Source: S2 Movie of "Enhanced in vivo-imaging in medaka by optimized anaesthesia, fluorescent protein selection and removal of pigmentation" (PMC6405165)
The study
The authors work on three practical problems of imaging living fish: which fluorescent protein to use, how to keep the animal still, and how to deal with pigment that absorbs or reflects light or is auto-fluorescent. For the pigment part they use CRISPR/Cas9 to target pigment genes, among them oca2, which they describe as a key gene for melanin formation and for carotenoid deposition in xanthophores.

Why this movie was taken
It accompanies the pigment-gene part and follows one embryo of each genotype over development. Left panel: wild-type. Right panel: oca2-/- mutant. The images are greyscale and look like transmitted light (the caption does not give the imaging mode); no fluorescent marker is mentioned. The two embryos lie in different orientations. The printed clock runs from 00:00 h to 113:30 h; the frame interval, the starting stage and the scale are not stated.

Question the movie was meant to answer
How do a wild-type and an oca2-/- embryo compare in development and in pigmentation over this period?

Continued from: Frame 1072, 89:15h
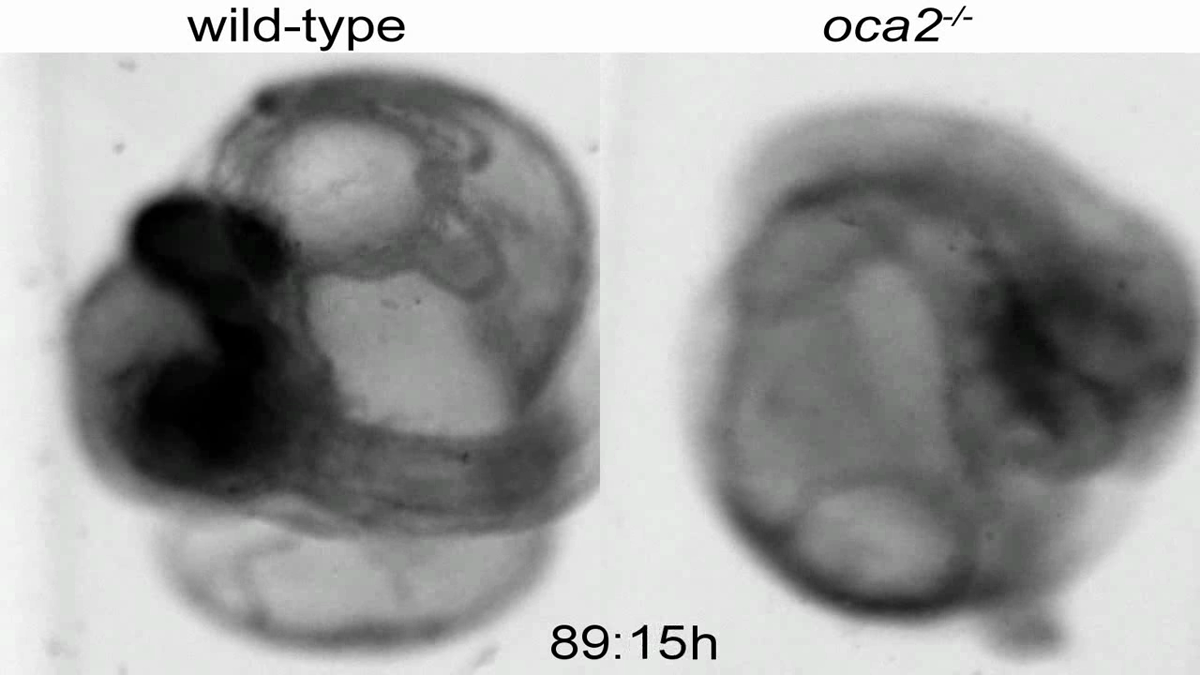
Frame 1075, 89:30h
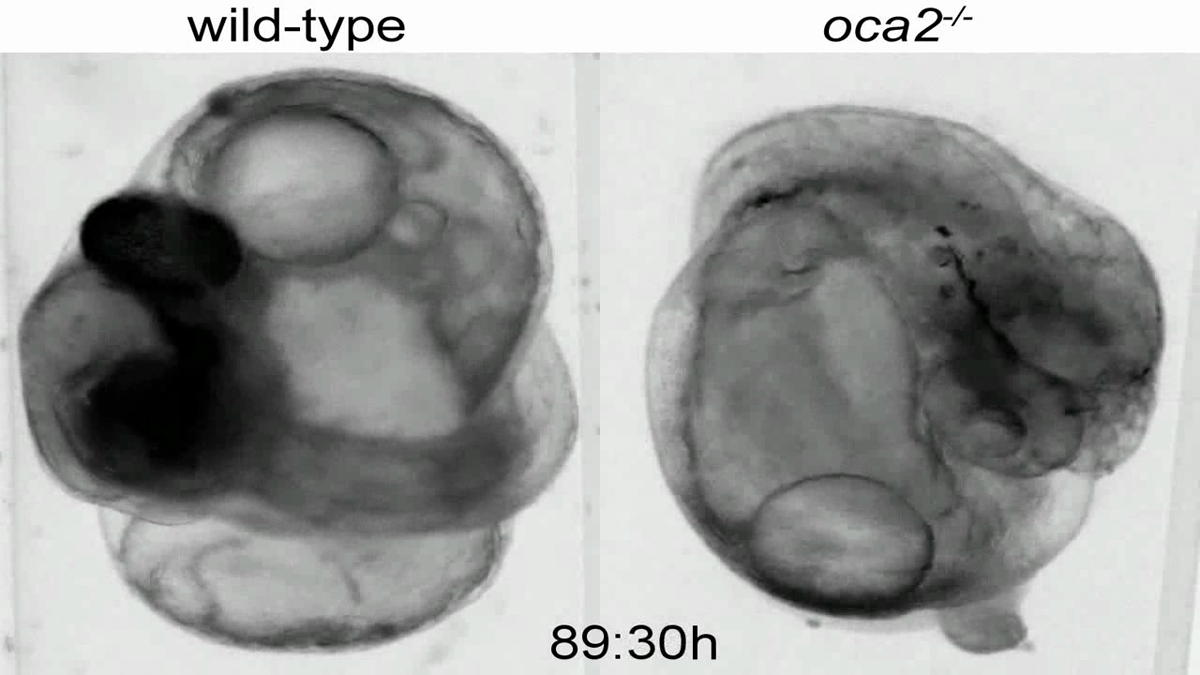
Neither embryo visibly developed in these 15 minutes. Both shift together and a deeper plane sharpens, so this is another repositioning and refocus, but it tests several earlier readings.

The mutant's eye now shows a clear lens within its rounded cup, still translucent over most of the cup and without a black retinal coat, more than three days after wild-type pigmentation began. Eye formation has therefore continued without heavy retinal melanin. Much of the shadow behind the eye resolves into a narrow, branching line of very dark material, set in grey overlapping tissue, with the two rounded probable otoliths beside it. The line is probably a row of pigment cells along the head; leucophores remain likely, but transmitted light cannot exclude residual melanin. A similar dark streak now shows along the trunk above the yolk.

The wild-type eye keeps its dense black coat with a crisp edge, so blur did not create that contrast. Its lipid droplet is smoothly rounded, with a small globule beside it, probably another lipid droplet. The apparent indentation was therefore overlying surface vessel or membrane, not deformation of the droplet. The vessel loop drops out of this plane, so it lies more superficially.

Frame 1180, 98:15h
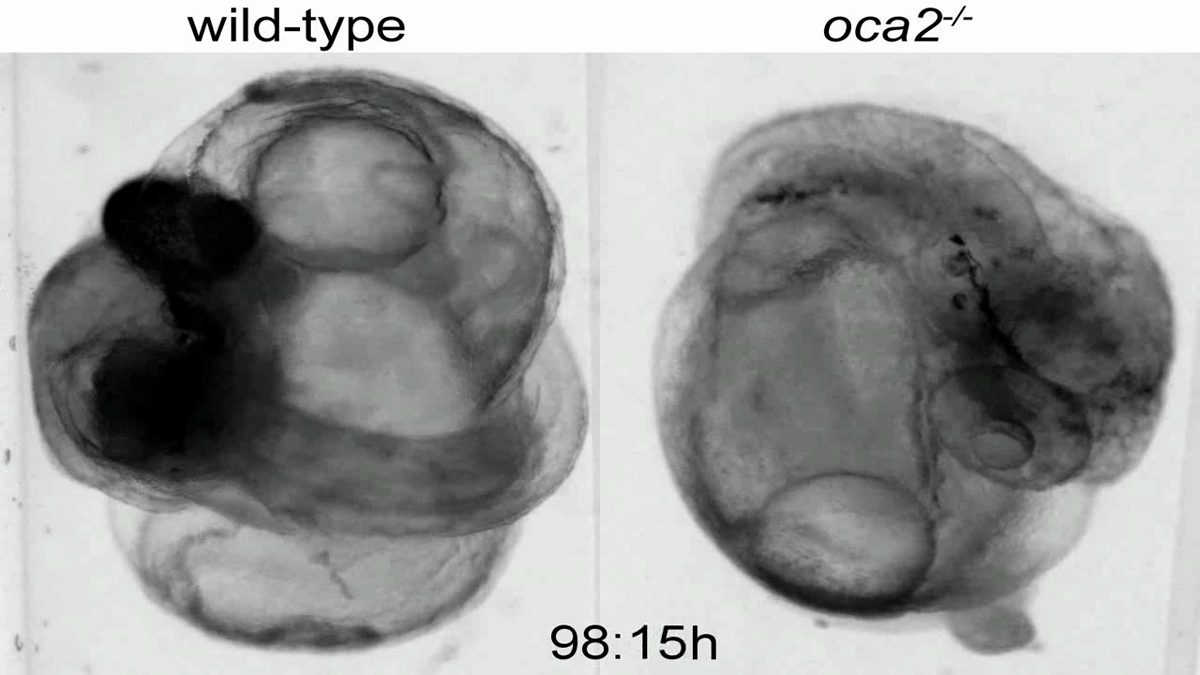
The mutant eye keeps its form without a black coat: its lens gains a crisp, nearly circular rim from about 93 h and stays in view to 98:15 h, although head movement or a focus shift could also sharpen it. A smooth dark patch in the cup beside the lens does not deepen, staying near 14% of background brightness against about 4% in the wild-type eye, so overlapping tissue is more likely than late melanin. The two probable otoliths beside the dark line on the head sharpen into rimmed discs.

The wild-type heart probably becomes visible. A two-lobed grey body between the black eye, the lipid droplet and the yolk changes density and outline from one image to the next while its neighbours stay still, as a beating heart sampled at scattered phases would. In medaka the heart lies between yolk and embryo (PMC3936829).

The small globule beside the wild-type lipid droplet disappears from that position between 91:30 and 92 h, and a curved outline of similar size then appears within the droplet and persists, so the globule has probably slid over or under it rather than fused. A beaded yolk vessel sharpens beside the eye, whose melanin remains near saturation.

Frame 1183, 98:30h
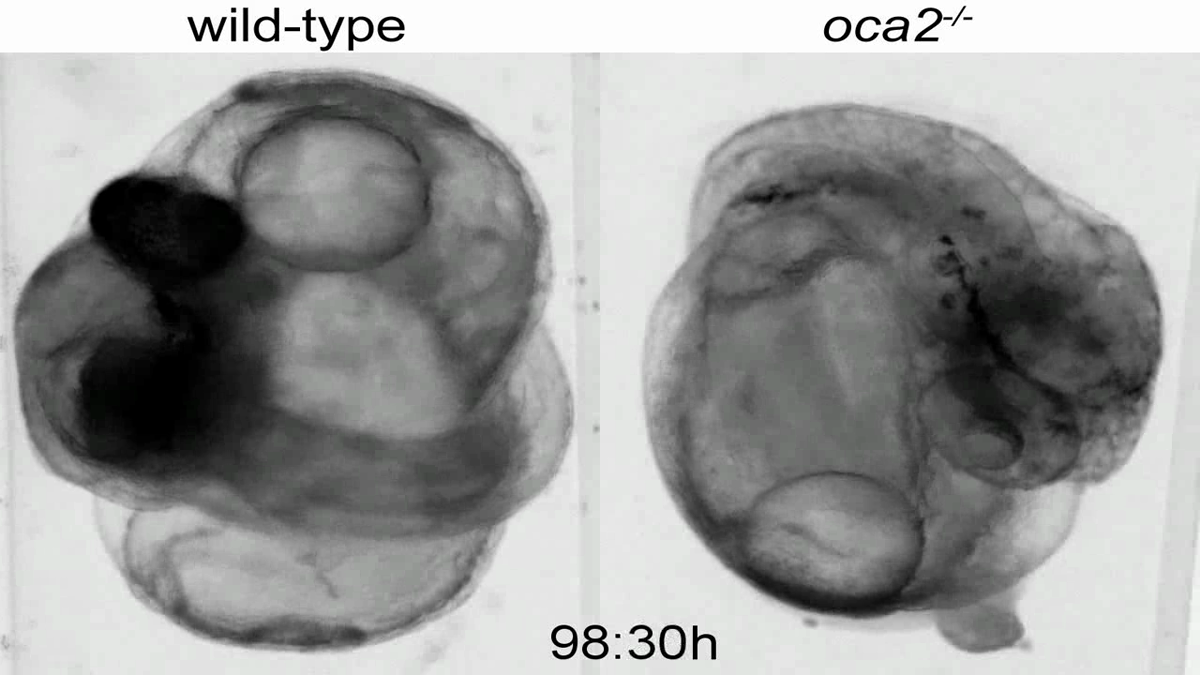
Neither embryo visibly developed in these 15 minutes. Both shift the same way together and a different depth comes into focus, so this is a third repositioning and refocus rather than growth or embryo movement.

In the wild-type, the beaded yolk vessel beside the eye loses its crisp edge while the droplet gains a smooth, simple outline. The vessel and the wavy dark line along the droplet's far side therefore probably belong to a more superficial yolk layer. The eye stays black with a sharp margin and only faint central flecks, so its dense retinal melanin holds up across planes.

In the mutant, the lens rim softens and the probable otoliths lose their ring-like look, so focus probably contributed to the sharpening of the lens I described to 98:15 h. The cup around the lens remains grey and translucent, and the very dark branching line on the head persists, still unidentified. The absence of a black retinal coat therefore survives another change of focus.

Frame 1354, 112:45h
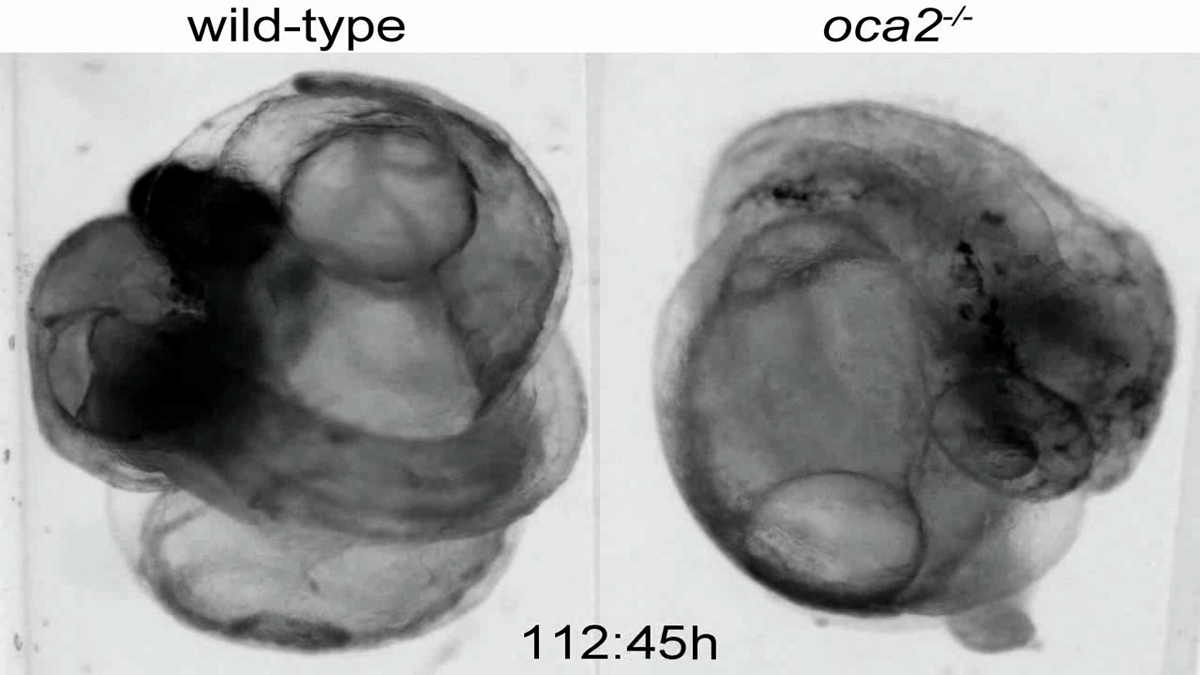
The mutant still keeps its eye without a black retinal coat, more than four days after wild-type pigmentation began: most of the cup stays near 28% of background brightness, against about 2% in the wild-type eye. Its lens remains a recognisable oval throughout. From about 106 h a dark crescent spreads along one edge of the lens, and from about 109 h fine pale streaks appear across the lens itself. A slow turn of eye or head, so that light crosses lens and retina at a different angle, would explain both. The crescent is locally as dark as the wild-type eye, however, so a patch of late pigment cannot be excluded. The dark line on the head breaks into separate clumps, consistent with a row of pigment cells rather than one continuous structure.

The wild-type heart, two lobes between eye, lipid droplet and yolk, comes into clearer view from about 103 h. It keeps changing from image to image while the eye and open yolk hardly vary, so a beating heart fits better than a fin; the pectoral fin seen earlier lies beside the trunk. The wild-type eyes remain black. The flecks on the eye beside the droplet sharpen to about 103 h, then fade as surface membranes become crisp, so focus probably drifts outward again. A pale, sharply bounded space widens beside the second eye, perhaps its lens or the chamber in front of it as the head turns.

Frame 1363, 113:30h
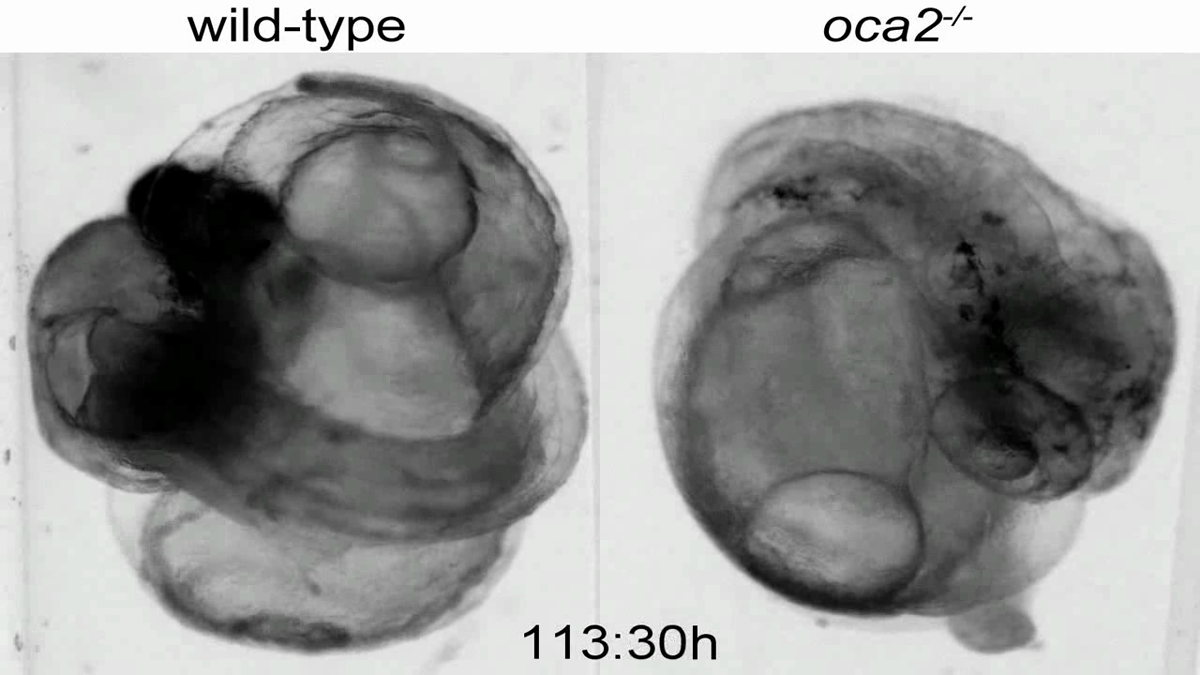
Neither embryo visibly grew or gained pigment in these last 45 minutes. The wild-type eyes stay black, while the mutant eye keeps its rounded outline and translucent cup. The dark crescent beside its lens and the pale streaks across the lens persist with only slight shifts, which fits lens and retina seen at a slightly different angle, though a local patch of pigment remains possible.

In the wild-type, the two-lobed body between head and yolk changes shape and density back and forth while the eye and droplet beside it barely move. That is what a beating heart sampled at different phases would look like, and its position and two lobes fit atrium and ventricle, although no regular rhythm can be read at 15-minute intervals.

Over the whole movie, the mutant builds an eye with lens and cup and probably otoliths and yolk vessels, but never the black retinal coat. This fits loss of Oca2 blocking melanin rather than eye formation. Its dark head cells remain unidentified, probably leucophores, and the differing views prevent a fair comparison of body pigment or developmental rate.

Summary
Each embryo builds its body over a yolk that feeds it, while pigment cells form alongside other organs. In fish generally, retinal pigment epithelium and neural-crest melanophores make melanin inside melanosomes, where Oca2 is thought to set conditions for tyrosinase; in medaka, Oca2 is essential for melanin (PMC3755918).

At 00:00h both embryos have a brain and eyes without a black coat. In the mutant, a dense mass beside the lipid droplet disperses at about 3-5h and fine yolk vessels appear, probably the start of circulation. From about 7h the wild-type retinal epithelium darkens as a granular mosaic, first along the outer cup margin. The snout-side half of one eye leads: at 37:00h it is near 21% of background brightness and the other half near 35%. Darkening levels off by about 58h. The mutant eye never gains that coat, yet it forms a cup and lens, seen as rings by 55:30h and clearly at 89:30h and 98:15h. Probable otoliths are hinted at by 22:45h and clear at 43:15h. Vessels become prominent on both yolks between about 37h and 68:30h. The wild-type rocks strongly on its yolk until about 48h and then quietens. It grows a probable pectoral fin, and a probable beating heart shows from about 90h. Jumps at 43:15h, 89:30h and 98:30h are refocusing, not development.

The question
The movie answers this partly. For eye pigmentation the answer is clear: the wild-type retina blackens while the mutant's never gains a comparable coat in more than four days (compare 00:00h, 43:15h, 68:30h and 98:15h). Only a crescent beside the mutant lens becomes very dark after about 106h, probably overlapping tissue seen at a new angle. The lens and translucent cup at 98:15h argue that eye formation continues without the coat, as expected if Oca2 loss blocks melanin. Normal development is only broadly supported, because staging, orientation and focus differ and there is one embryo per genotype. Body pigment cannot be compared fairly, since dark cells persist on the mutant head (98:15h, 113:30h). Greyscale images cannot show carotenoid in xanthophores.

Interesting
1. The mutant keeps very dark, branched head cells, in a line behind the eye at 98:15h that looks clumped by 113:30h. They are probably leucophores: in medaka these appear under the midbrain and hindbrain by 18-19 somites (PMC3974636), and the oca2 mutation removes colour from melanophores and xanthophores but is not listed as removing leucophores (PMC3755918). They would leave a light-scattering obstacle to imaging despite melanin loss; residual melanin is possible. I am moderately confident. Reflected light, leucophore markers, or an added leucophore-gene mutation would test this.

2. Wild-type retinal darkening begins at the cup's outer margin, and one eye stays darker in its snout-side half from about 23h until the halves converge near 55h. Melanin synthesis could start in a spatial order, but viewing angle could mimic this, so confidence is low. Imaging fixed-orientation embryos in three dimensions with a tyrosinase-family reporter would decide.

3. Wild-type yolk vessels change from gentle to winding courses by 68:30h, and one bend narrows to a hairpin by 82:45h. This comes after the rocking subsides, so flow-driven remodelling or slow yolk shrinkage may fit better than strong contractions; I am fairly sure of the changed shape, but not the cause. An endothelial reporter with blood-flow imaging, plus slowing the heart or blocking contraction, could separate them.

